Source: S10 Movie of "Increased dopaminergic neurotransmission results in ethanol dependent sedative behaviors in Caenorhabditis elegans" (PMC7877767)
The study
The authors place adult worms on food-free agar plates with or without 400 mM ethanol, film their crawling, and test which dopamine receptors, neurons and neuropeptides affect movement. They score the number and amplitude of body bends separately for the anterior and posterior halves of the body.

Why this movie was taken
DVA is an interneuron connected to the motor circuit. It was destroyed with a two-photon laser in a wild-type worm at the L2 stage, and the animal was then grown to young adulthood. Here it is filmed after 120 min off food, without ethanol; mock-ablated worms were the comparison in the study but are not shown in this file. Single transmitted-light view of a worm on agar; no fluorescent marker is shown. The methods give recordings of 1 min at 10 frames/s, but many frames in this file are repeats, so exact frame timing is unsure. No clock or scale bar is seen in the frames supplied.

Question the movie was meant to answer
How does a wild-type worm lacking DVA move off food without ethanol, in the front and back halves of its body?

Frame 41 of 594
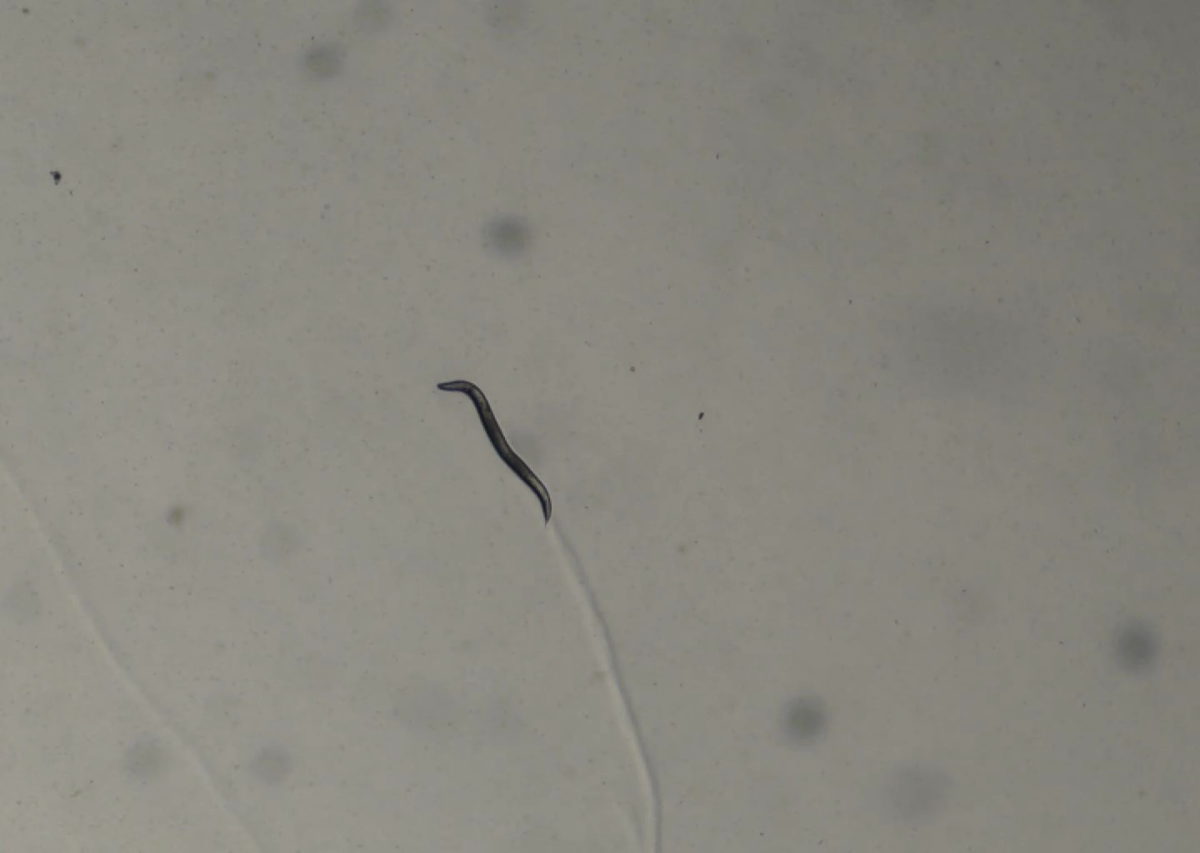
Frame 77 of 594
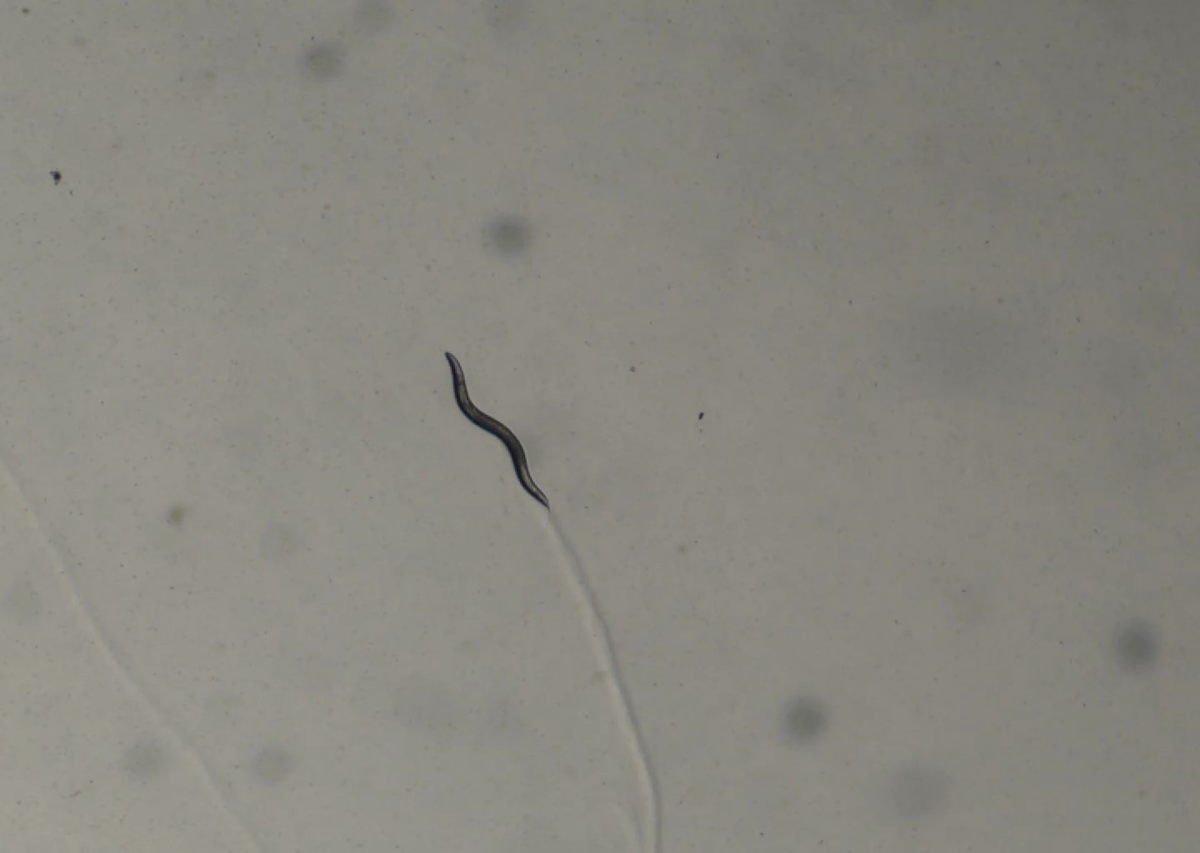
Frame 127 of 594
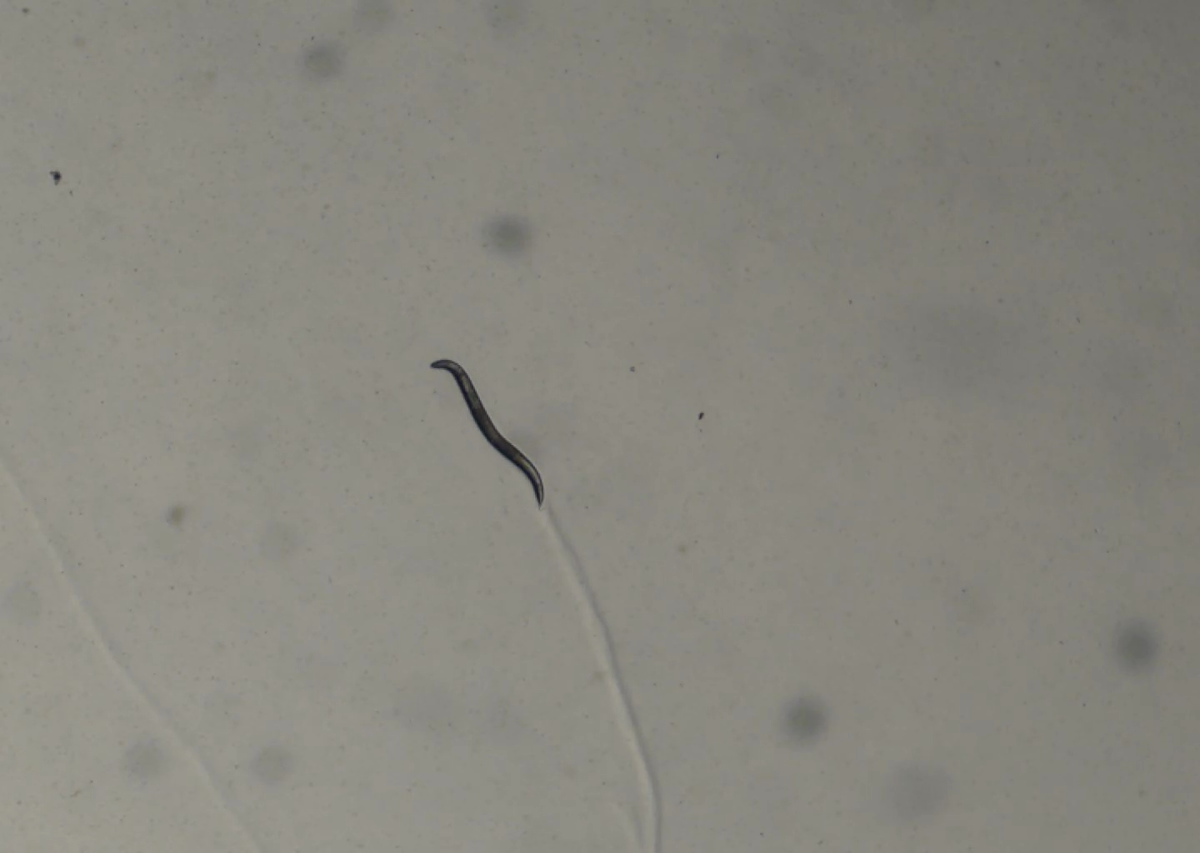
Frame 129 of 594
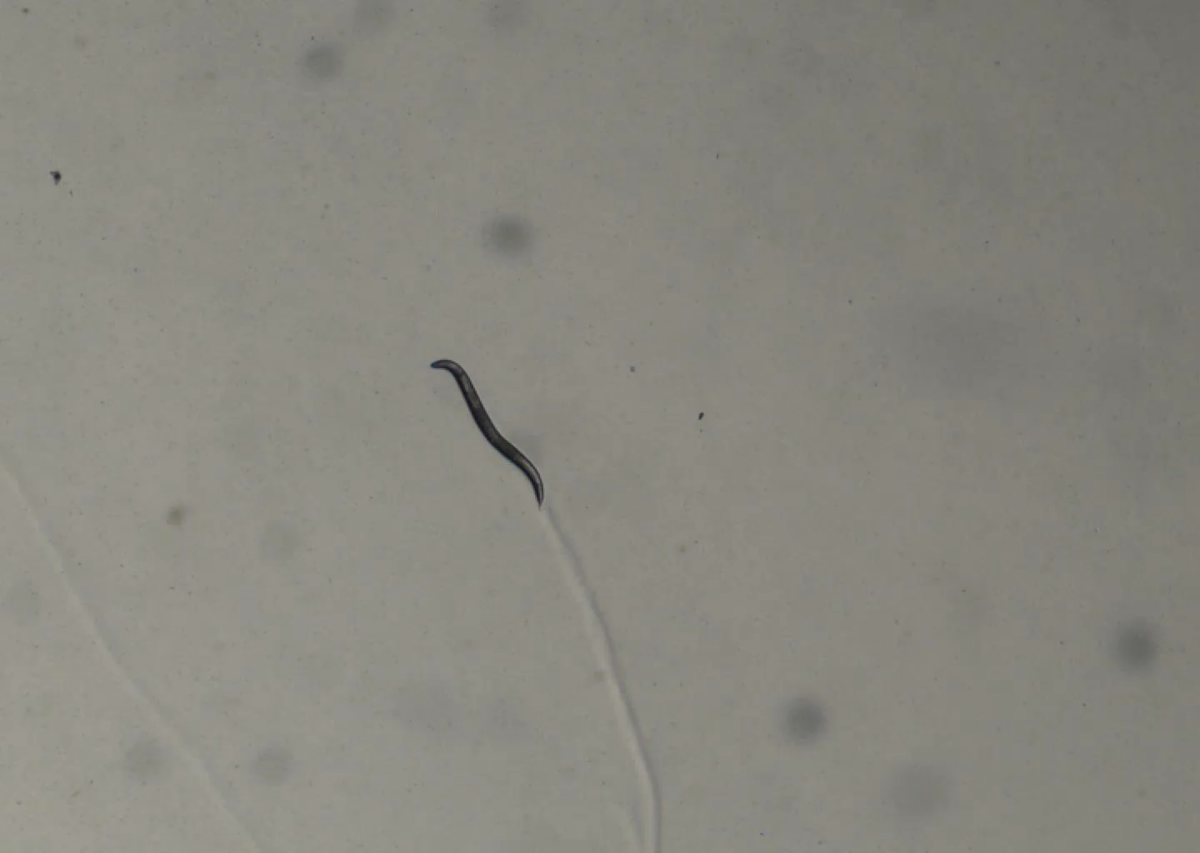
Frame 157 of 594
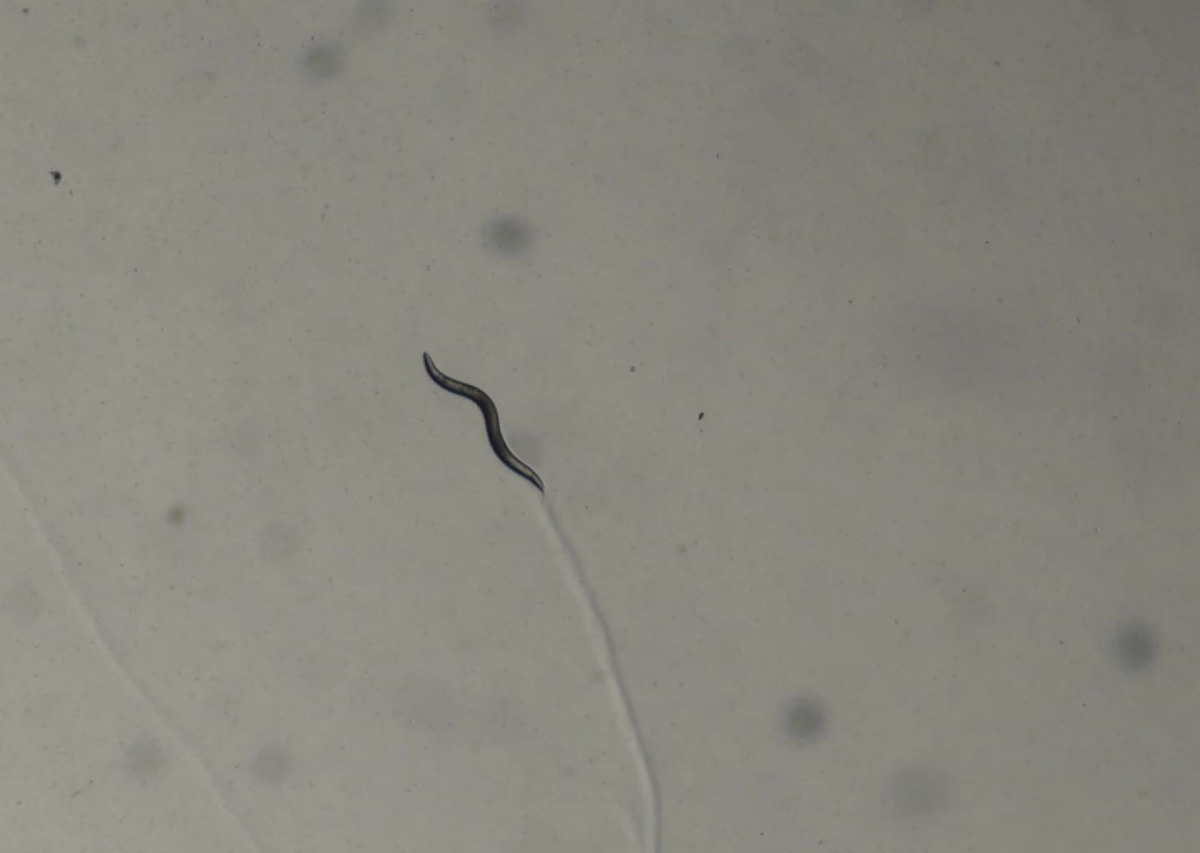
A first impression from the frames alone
Failed head swings fall on one side and in every second cycle, as if head and body were locked near 3:2. The three swings that die in the head (about 82, 243, 427) are all toward the inner side of the path. That same side makes the full hooks at about 28, 127, 184, 286, 362, 460 and 530. The intervals between those full hooks are about 99, 57, 102, 76, 98 and 70 frames, alternating long and short, and each long one contains one failed swing. Three inner-side head swings per two body waves is what a faster head rhythm coupled to a slower body rhythm would give, and it fits the excess of head side changes (about 22) over rear ones (about 13). Separate head and body rhythms are known from other work; a locked ratio here is inference from only three failed swings, one of which comes just before the reversal.

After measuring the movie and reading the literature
Worm's head swings outnumber its body waves
In one slow worm lacking the DVA neuron, 3 of 10 head swings to the inner side were weak and died in the neck while the body hardly advanced, but this single movie gives no good evidence that head and body were locked in a fixed three-to-two rhythm.

The test the claim needs most, a phase test for 3:2 locking, came out negative, and the control it needs, a mock-DVA worm off ethanol, is not among the movies.

The swings themselves are real. With repeated frames removed (198 distinct pictures), the head makes ten inner and ten outer swings. Three of the ten inner swings, at about 82, 241 and 424, are weak (10-15 degrees against 44-52) and end in the neck. Half-cycles fall from 20 in the head to 15 in the neck and 9-11 in the rear.

One correction is needed. The outer swing after each failed inner one is also lost as a separate wave, because the neck stays bent outward. A whole head cycle drops out. "Inner side only" mainly says which way the neck was bent at the time.

A fixed 3:2 rhythm is not supported. The long intervals contain a failed swing because skipping a hook lengthens the interval. Six intervals alternate by chance in 17% of orderings, and spacing of exactly three cycles has a 3.3% chance before allowing for selection. The phase test gave p=0.29 to 0.95, but six rear cycles make it weak. The third failure runs into a backward step at 436-439.

The six lost swings coincide with a stall: the body moves more slowly around them than around the other 14. Yet it is not clearly slower beforehand, and most successful swings start equally slowly. These are three episodes, and a bend that does not travel gives no thrust. I therefore claim only that stalling and failure occur together; which causes which is untested.

Waves also vanish in 2 of 5 other movies, in worms that keep DVA but are on ethanol, around mid-body. In one of these, S4, loss did not follow speed. Wave loss as such is not special to DVA removal; whether loss at the neck is special cannot be judged.

The paper plots more front than rear bends after DVA ablation (about 10 against 5, S6C) and slightly more even in untreated worms (Fig 1D), but I found nothing on single head swings. Kaplan et al. already describe head bends that stop before mid-body, whose side follows the last travelling bend and which favour long, slow body cycles. Their casts are faster than travelling bends. Here cycles with a failure tend to be shorter, not significantly, so casts and aborted bends remain undecided. What is left as new is one example in a DVA-ablated worm, of low interest.

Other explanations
1) Aborted travelling bends. For: failed swings fall in a continuous inner-outer alternation, and S3 and S4 lose waves at mid-body. Against: cycles with a failure tend to be shorter, not equal. About 45%.
2) Head-casts (Kaplan et al. 2020): non-travelling, phase-restricted, side set by the last travelling bend, commonest in long body cycles. For: neck holds its outer bend throughout all three episodes; stopping zone; cycles touching a failure tend to be shorter (one outer interval of 27 frames). Against: shortening not significant (p=0.12), 27-frame interval ends at the backward step. About 35%.
3) True 3:2 locking. For: failures at cycles 2, 5, 8 of 10; no extra swing in the short intervals. Against: phase test null, ratio 1.56-1.79, about six rear cycles, third failure runs into a backward step. About 5%. The test is weak at this length, so a lock is unsupported, not excluded.
4) Effect specific to DVA loss. For: S6C front-rear gap widens after ablation; loss at the neck here, mid-body in S3/S4. Against: wave loss in 2 animals with DVA, both on ethanol; no mock movie. About 10%, cannot tell.
5) Frame repeats or tracing artefact. Excluded for episodes 1 and 2 by viewing and deduplication; possible for details at 436-439. About 5%.

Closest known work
Nearest: PMC7014571 (Kaplan et al. 2020; opened, passages). Head bends either travel or stop before mid-body (head-casts); casts start at restricted phases, their side depends on the preceding travelling bend, they favour the longest body cycles and rise when worms slow off food. Same: dying swings, side bias, long slow cycles. Differs: their casts are typically faster and judged distinct from aborted bends; here the shortening is not significant. Left as new: one DVA-ablated example.
PMC5780042 (Fouad et al. 2018; opened, passages): head and tail at two frequencies when neck coupling is disrupted; there the tail is usually faster, here the head.
PMC4148232 (opened, passages): DVA ablation at L2 had little effect in wild type under normal food.
PMC8626090 (opened, passages): loss of nlp-12 reduces head and body bending; nothing on failed swings in the passages read.
PMC6010301, PMC4854516, PMC8560089: abstracts only, not opened.

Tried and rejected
3:2 locking by synchrony index. Interval alternation as independent evidence. Strict one-sidedness. Slowing before failure as its cause: not shown at most sites and windows. My earlier statement that failed swings keep the pace of full hooks: withdrawn, since cycles touching a failure tend to be shorter, though not significantly. A general link of slowing with wave loss in other movies: S4 rho 0.00. dop-2 movie as positive control: tracing failed once, then curvature too low to count. S7 speeds near frames 325-355 implausible, not used. The ridge trace is unreliable at weak bends and was not used alone.

